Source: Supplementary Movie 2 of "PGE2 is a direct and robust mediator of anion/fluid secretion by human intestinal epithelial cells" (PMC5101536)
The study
The authors grow organoids, hollow 3D cultures of epithelial cells, from human intestinal biopsies in Matrigel, under conditions that keep them undifferentiated. They add candidate regulators of anion and fluid secretion and use the cross-section area of each organoid as the readout.

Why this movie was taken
It follows jejunal organoids for longer than the standard assay, to help decide what time window is suitable for measurement. Forskolin (10⁻⁶ M), used as the positive control, was given on the day after passage. Most organoids in the study come from uninflamed mucosa of Crohn's disease patients; the donor for this movie is not stated. It is a single-panel, greyscale phase-contrast time-lapse with no fluorescent marker, at 37 °C and 5% CO₂. It runs for up to 360 min; the methods give 1 min between images, which fits the number of distinct frames. A clock is printed on the last frame but not on the first. Scale bar 100 µm.

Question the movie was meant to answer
What happens to the size and shape of individual organoids over six hours in forskolin, and do they all behave alike?

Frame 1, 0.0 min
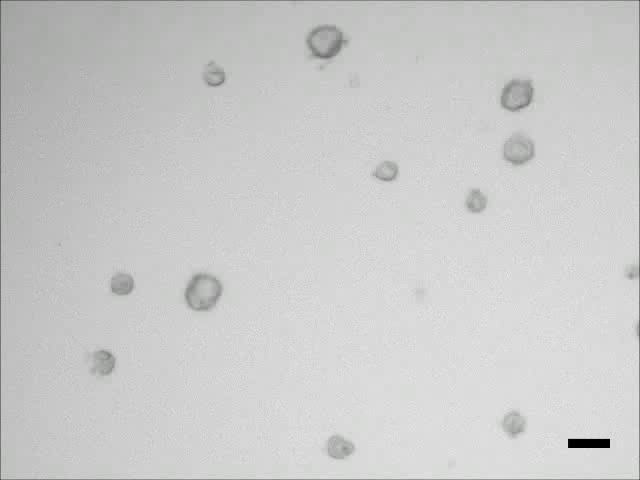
Each body here is a jejunal epithelium closed into a sphere: stem and progenitor cells joined by tight junctions, with basal sides against the Matrigel and apical sides facing a sealed lumen. In intestinal epithelium, basolateral NKCC1 loads chloride into the cell, driven by the Na⁺/K⁺-ATPase, while K⁺ channels maintain the electrical force for its exit through apical CFTR. Sodium follows between the cells, and water follows the salt. Forskolin activates adenylyl cyclase, so cAMP and PKA should open CFTR and the trapped fluid should inflate the lumen. Cross-section area therefore reports net secretion against leak, absorption and wall stiffness, not chloride current directly.

At the start the organoids are small and uninflated, as expected one day after passage breaks the cultures up. Eleven lie fully in the field, roughly 50 to 90 µm across. The largest already enclose a lumen, seen as a pale centre within a thick, darker wall; several smaller ones are compact, with little or no resolvable cavity, and a few are lobed or carry attached material, probably shed cells. No swelling can be judged from one frame, and the exact moment of forskolin addition is not marked. This spread in size and lumen development already gives reason to expect unequal responses.

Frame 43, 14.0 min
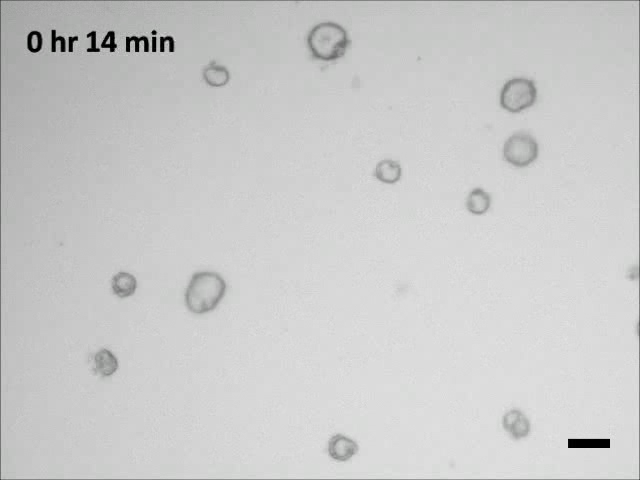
The organoids have begun to secrete into their lumens, and the fluid is inflating them with little lag, as expected if forskolin has opened CFTR through cAMP. The larger cysts widen by roughly 10% in diameter, about a fifth to a quarter in cross-section area, and their walls look thinner around a clearer cavity.

Small size does not delay the response. Most of the small organoids widen by about 8–13% in diameter, as much as the large ones. In the compact one near the largest left-hand cyst, a pale spot by about 5 min becomes an obvious central lumen by 9–14 min while the outer wall widens by roughly 5–9%. Fluid is probably opening a collapsed or tiny cavity as the cells flatten or lose volume with their KCl, so outer area slightly under-reports early secretion there. A slight focus shift may sharpen some rims, but not explain the general widening.

Responses already differ: the lower-right organoid shows two pale compartments, perhaps separate lumens, while the ragged lower-left one remains dense with little clear cavity and widens by only 2–3%.

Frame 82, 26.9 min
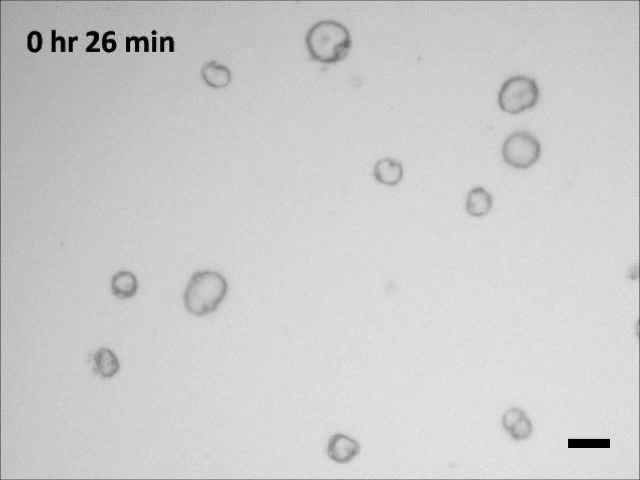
Secretion is continuing without a visible plateau, and the tight junctions are holding the fluid in: no organoid ruptures or deflates. The larger cysts gain roughly another 5–10% in diameter, or 10–20% in area, through steady widening, the large left-hand one least. That is too fast for cell division, so existing cells must be stretching around more fluid. A radius gain of about 3–4 µm in 13 minutes implies net fluid entry near 0.2–0.3 µm per minute across the wall.

The small organoids keep widening at least as fast in proportion, by about 10–13% in several cases. The compact one, whose cavity has now opened, speeds up to match them, which supports the idea that there the fluid first made room inside and then pushed the wall outward. The ragged lower-left organoid is also beginning to show pale interior areas, so its response looks delayed rather than absent.

Shape still varies. The lower-right organoid enlarges by about a tenth in diameter and keeps a dark partition between two pale compartments, probably an epithelial septum. The top cyst keeps a dark mass at one side, perhaps thicker epithelium or retained cells, while the rest of its wall expands.

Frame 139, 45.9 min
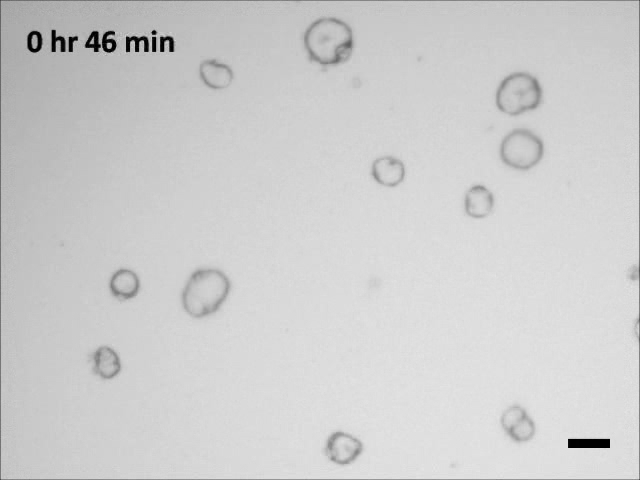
Every organoid is still secreting faster than it leaks or absorbs, and the rate is holding. The larger cysts add another 7–11% in diameter, roughly 15–23% in area, over 19 minutes. That is a radius gain of about 0.23–0.30 µm per minute, close to the previous interval within outline error, so neither rising wall tension nor back-leak has yet slowed filling measurably.

The small organoids keep pace proportionally. The compact one beside the large left-hand cyst is now a clear, round shell about 8% wider, as expected once its cavity is open and added fluid pushes the wall outward. The lower-right organoid enlarges too, with both compartments widening around a persistent partition, supporting two secreting lumens. The ragged organoid grows least and retains dark internal strands.

The top cyst's dark mass stays put as its thin wall expands, so stretch is probably uneven around the epithelium.

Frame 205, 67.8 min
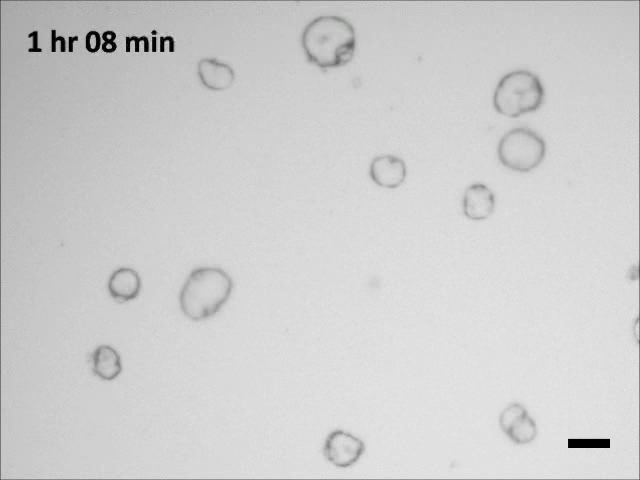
The organoids keep filling steadily, with no plateau and no rupture, so net secretion still outpaces leak and absorption past one hour. The larger cysts gain about 8–10% in diameter, or 15–20% in area, over 22 minutes. Their radius grows by roughly 0.2–0.25 µm per minute, a little slower than at first.

That slowing need not mean weaker secretion. Multiplying radius gain by the growing wall area gives a roughly constant volume inflow per organoid since about 14 min, near 8–13 pL per minute for a large cyst and about 4 pL per minute for most small ones, within outline error. The same cells, spread over a larger surface, could be secreting at an unchanged rate, so area alone would make steady transport look like fatigue.

Most small organoids widen by a similar 7–10%, and the ragged one lags at about 5%. Stretch does not erase shape: the upper-left organoid keeps its blunt corner, the lower-right one its partition, and the top cyst its dark mass, probably because those parts are stiffer or thicker.

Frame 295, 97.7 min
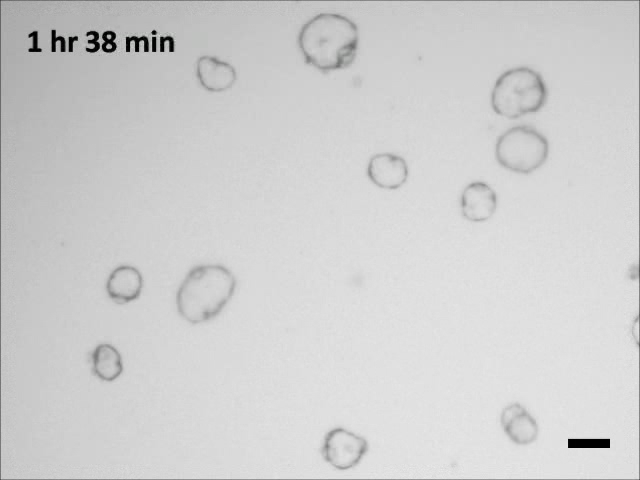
The organoids are still secreting faster than they lose fluid at 98 minutes, with tight junctions holding and no plateau. The larger cysts gain about 10% in diameter, or 20% in area, over 30 minutes. Their radius grows by about 0.2 µm per minute, much as in the last interval, which fits roughly constant volume inflow (around 10 pL per minute for the largest), though outline error leaves room for slow change. Several small organoids keep pace proportionally, but the ragged one again gains only about 5%.

Local wall mechanics now shape the response more clearly. The upper-left organoid bulges on both sides of a point that lags, so its blunt corner becomes a notch, and the bottom organoid grows more angular on one side; stiffer or thicker epithelium probably resists stretch there. In the lower-right organoid total size barely changes while one compartment rounds up and the other shrinks to a cap. The septum may be bowing under unequal pressure, although two overlapping organoids shifting position could look similar.

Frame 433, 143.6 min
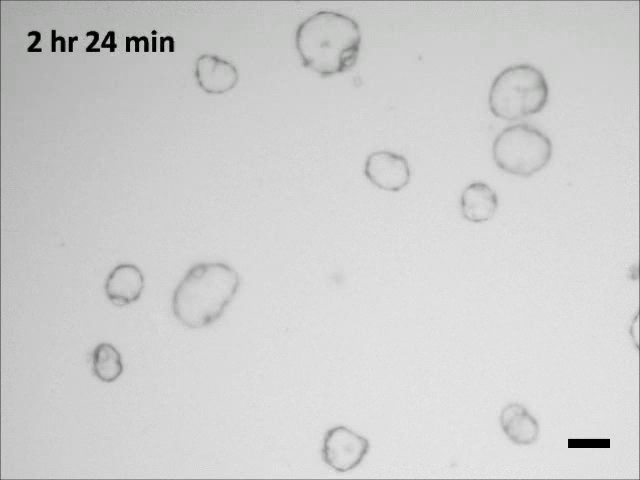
The larger cysts are still net secretors at 2 h 24 min, with no plateau or deflation. They gain roughly 9–11% in diameter, or 20–25% in area, over 46 minutes. The top cyst's radius grows at about 0.15 µm per minute, slower than before, yet its estimated volume inflow stays near 11 pL per minute. That again fits unchanged transport filling a larger sphere, though outline error cannot exclude a modest decline.

The first clear loss of luminal fluid comes from a small organoid. The one nearest the right-hand pair keeps pace until about 112 min, sheds about a tenth of its area by 120 min, most of it in a few minutes, then refills at close to its former rate. Its net gain of only 3% therefore hides continued secretion interrupted by a leak, probably a brief opening of stretched junctions that resealed. The two-compartment organoid also dips by about 5% around 109–119 min and regains it, so its static size may reflect small leaks balancing inflow. The ragged organoid barely changes without any such dip; fewer secreting cells, more leak or a stiffer wall could hold it back. The central organoid keeps pace with the large left-hand cyst.

The upper-left organoid rounds up and its notch becomes shallower, so rising pressure is probably stretching the part that lagged. The top cyst's dark mass now shows pale pockets, perhaps folded epithelium opening or small side cavities.

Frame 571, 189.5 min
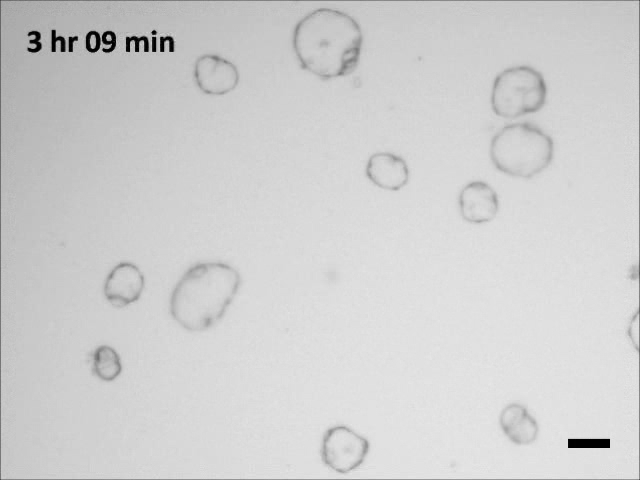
Wall failure now interrupts filling in several organoids. The central one shrinks between about 154 and 157 min, losing a fifth of its cross-section area, and the upper member of the right-hand pair between about 156 and 161 min, losing a quarter or more; if roughly spherical, each loses about a third of its volume. For the larger one that is about 600 pL, near 100 pL per minute outward, too fast for simply stopping secretion and unlikely to be absorption. Stretched junctions or a small wall tear probably opened, releasing fluid while the elastic wall recoiled and thickened; the breach itself is not resolved, though the upper pair member develops a sharp notch facing its partner.

Both begin refilling at once and regain about 10–15% in area by 189 min, the pair member at about 8 pL per minute, much as before its collapse. So the epithelium probably resealed within minutes and kept secreting. Losses of only 4–6% occur in the bottom organoid (about 155 min), the two-compartment one (160 and 180 min) and the small one nearest the pair (172–179 min). Three or four organoids leaking within ten minutes could share a trigger, but the others keep their fluid, arguing against a field-wide loss of forskolin drive.

The ragged organoid behaves differently, shrinking gradually by about 15% from 150 min onward, which suggests slow leak or absorption outrunning weak secretion. The top and left cysts and the lower pair member gain about 8–15% in area, and the lower one's inflow has eased slightly without any leak. The upper-left organoid loses its notch as its lagging wall rounds out.

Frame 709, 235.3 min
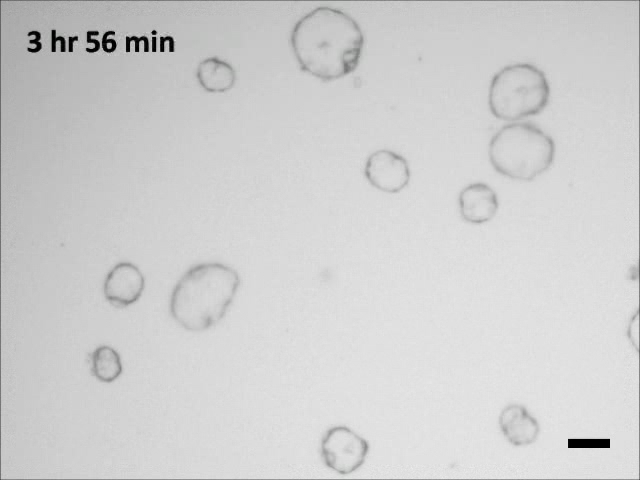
Another organoid now loses luminal fluid abruptly. The upper-left one shrinks between 203 and 207 min by about 30% in area, or roughly 40% of its volume if near spherical. Its wall thickens and folds inward at a point that was already dark, consistent with a stretched epithelium recoiling after a junction or tear opened. It starts refilling at once and regains about 10% in area by 235 min, so the leak has probably resealed and its cells are still secreting.

Smaller losses explain why several others seem static. The large left-hand cyst gains 4%, drops 7–8% in area at 213–215 min and begins to recover; the small organoid nearest the pair drops about 6% at 212–216 min, and the bottom and two-compartment ones about 7% near 200–205 min. Each keeps filling between losses, so these plateaus are partly fill-and-leak cycles rather than simple loss of secretion.

The upper right-pair member and the central organoid gain about 20% and 18% in area, returning to their pre-collapse size, which strengthens the resealing idea and shows that forskolin still drives secretion. The ragged organoid stops shrinking and begins to regain area.

Net filling does ease where no leak is visible. The top cyst gains only about 5% in area, near 4 pL per minute, and the lower pair member 10%, near 5 pL per minute, about half and two-thirds of their earlier inflow. Slow leak, wall resistance or weaker secretion could each explain that.

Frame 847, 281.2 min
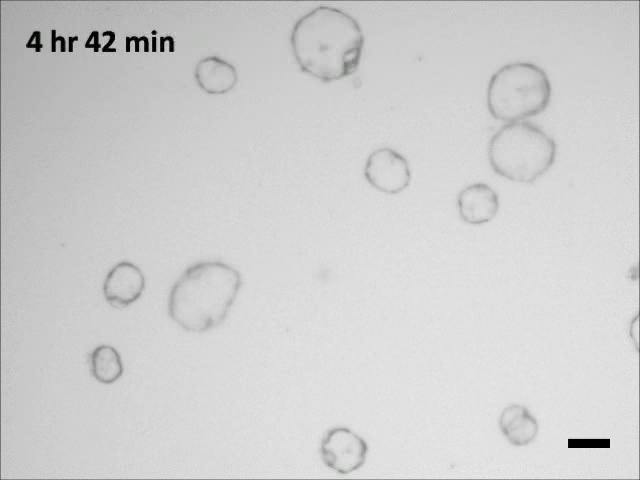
Forskolin-driven secretion is still refilling organoids that had lost fluid. The upper-left one continues its steady recovery, gaining another 15% in area as its folded wall unfolds and rounds up, so its epithelium has probably resealed.

The two-compartment organoid has its largest leak so far, and it comes in two steps. At about 236–239 min its lower compartment shrinks while the other looks fuller and the partition is lost from view; at 246–247 min the other compartment shrinks and the partition reappears. Together they cost about a fifth of its area, and nearly all is regained by 281 min. Two lumens that empty in turn, each resealing, are the likeliest cause, though tilting could alter how the partition looks. Comparing only the endpoints would miss it.

The small organoid nearest the pair and the bottom one show the same pattern on a smaller scale, losing about 4–6% near 235 min, the bottom one again near 260 min. The bottom organoid therefore ends no larger, because repeated leaks cancel its filling.

The upper pair member gains about 11% and the lower one 7%, until they touch. The large left-hand cyst gains 10%, recovering past the size it had before its last leak. The top cyst gains only a few percent, near outline error; secretion there may be matched by slow leak or absorption, or may have declined.

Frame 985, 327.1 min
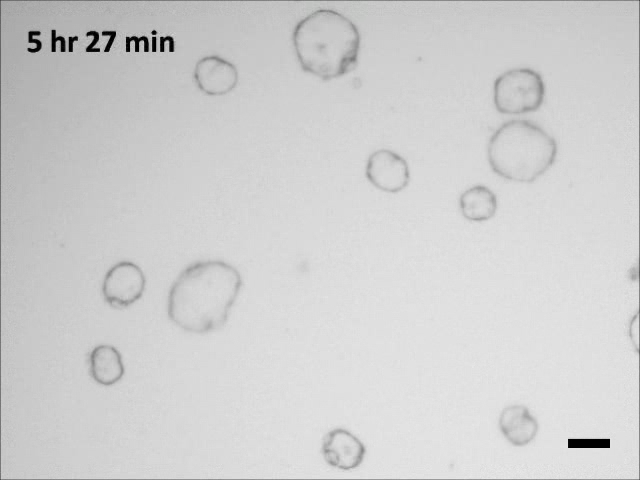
Wall failure now outweighs filling in much of the field, while forskolin still drives secretion. The upper right-pair member collapses a second time, between 282 and 288 min, losing about 45% of its area, or nearly 60% of its volume if near spherical. It pulls away from its partner with a thick, boxy wall, then regains about 14% in area, so it fills, leaks and refills, now at roughly half its earlier rate. Its first seal probably healed weakly, but renewed overstretching elsewhere is possible.

The bottom organoid follows at 293–295 min and the small one nearest the pair at 303–306 min, each losing about 30% of its area; both only partly recover. The top cyst loses about 15% between 305 and 314 min, just after one pale pocket in its dark mass disappears, perhaps a side cavity giving way first. The central organoid loses 6–8% twice, near 286 and 318 min. The two-compartment one drops by about 12% at 301–304 min and regains most of it; its partition is faint.

The failures do not coincide exactly, and the large left-hand cyst, the lower pair member, the upper-left and the ragged organoid keep enlarging, which favours local failure. Several do fall within minutes of each other, however, so a shared disturbance cannot be excluded.

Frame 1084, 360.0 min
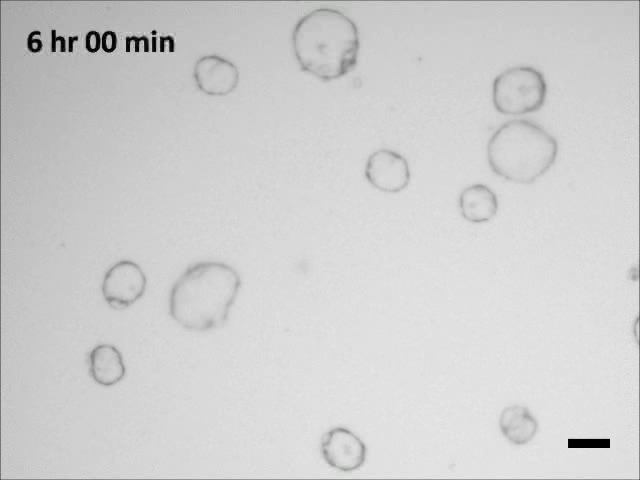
Refilling predominates in the last half hour, so secretion is still active at six hours and the recently leaking epithelia have probably resealed. The bottom organoid regains about 13% in area as the folded wall inside it smooths out, and the upper right-pair member and its small neighbour each regain about 11%, gradually. Several others, including the ragged and top ones, edge up by only 3–6%, near outline error.

Two leaks still interrupt this. The large left-hand cyst loses about 8% in area between roughly 332 and 338 min and has barely begun to refill. The two-compartment organoid first gains about 5%, then drops by about 13% at 339–341 min; its partition remains visible, so its lumens have probably not merged for good.

Over six hours the organoids share an early, monotonic swelling, then diverge through individual losses and refills: one stalls from about 78 min, the first clear drop comes near 116 min in a small organoid, and large collapses start near 154 min. Late area thus reports wall integrity as much as secretion, which favours measuring before the first losses. Similar behaviour is known elsewhere: over-inflated kidney-cell cysts burst and repair themselves, and intestinal organoids inflate and collapse through CFTR-driven filling (PMC10997591).

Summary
Each organoid is an epithelium sealed around a lumen. Forskolin should raise cAMP and open apical CFTR. Chloride leaves, sodium and water follow, and the trapped fluid stretches the wall. The movie shows the swelling and not the channels, which are known from other work.

Swelling is evident within 14 min in large and small organoids alike; compact ones also open a cavity as they widen. By 144 min the larger cysts have roughly tripled in cross-section area, with thinner walls. The top cyst gains about 11–13 pL per minute over this period, so its slowing radius need not mean weaker transport.

Individual organoids then lose fluid, mostly within minutes, and refill. A small one loses a tenth of its area near 116 min. Large collapses, 20–45% of area, follow at 154–161, 203–207, 282–288, 293–295 and 303–306 min, with a 15% loss in the top cyst at 305–314 min and many losses of 4–12% between. Stretched epithelium probably opens locally, releases fluid and reseals while secretion continues: after its first collapse the upper pair member refills at its previous rate. Net filling also slows after about 150 min in the lower pair member, which never visibly leaks. At 360 min several organoids are still refilling.

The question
Organoids first swell together, then behave individually. All enlarge up to 144 min, but unequally: the ragged organoid lags, and the two-compartment one stalls after about 78 min (frames at 0, 46 and 144 min). Afterwards the lower pair member and the compact left one keep growing without visible loss, the ragged one shrinks gradually and then regrows, and most others cycle between filling and leaking. Shapes become round, notched, angular or folded.

The 236 and 360 min frames show the divergence, but the losses appear only in intermediate frames. Endpoints alone would miss them.

The movie answers clearly for these eleven organoids, but only partly in general: there is one field, no untreated control and an unmarked forskolin addition time. It favours measuring within roughly the first 75–110 min, before leaks distort area.

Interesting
1. Failure and repair cycle. The upper right-pair organoid collapses twice (156–161 and 282–288 min), and the small organoid beside the pair loses fluid about five times. In kidney-cell cysts inflated too fast, burst cysts also repaired themselves, though most stopped inflating (PMC10997591); here they refill. I am fairly confident of fluid loss, less so of its route. Fluorescent dextran in the medium or lumen, with live ZO-1 and membrane markers, could show whether junctions or cells open.

2. Size does not predict failure: the large lower pair member never visibly collapses, whereas smaller organoids do. Local wall strength may matter more, and the notches, blunt corners and dark mass suggest uneven mechanics. Some losses also fall close together in time, so a shared disturbance needs excluding. Confidence is moderate, with few organoids. Confocal imaging of actin and myosin, plus myosin inhibition, and a second field imaged in parallel would test it.

3. In the lower-right organoid one compartment rounds up as the other shrinks by 98 min, and at 236–247 min they empty in turn. Two lumens may fill and leak separately across a septum. Confidence is low, since overlap or tilting could look similar. Dye injected into one compartment during 3D imaging would reveal whether they connect.

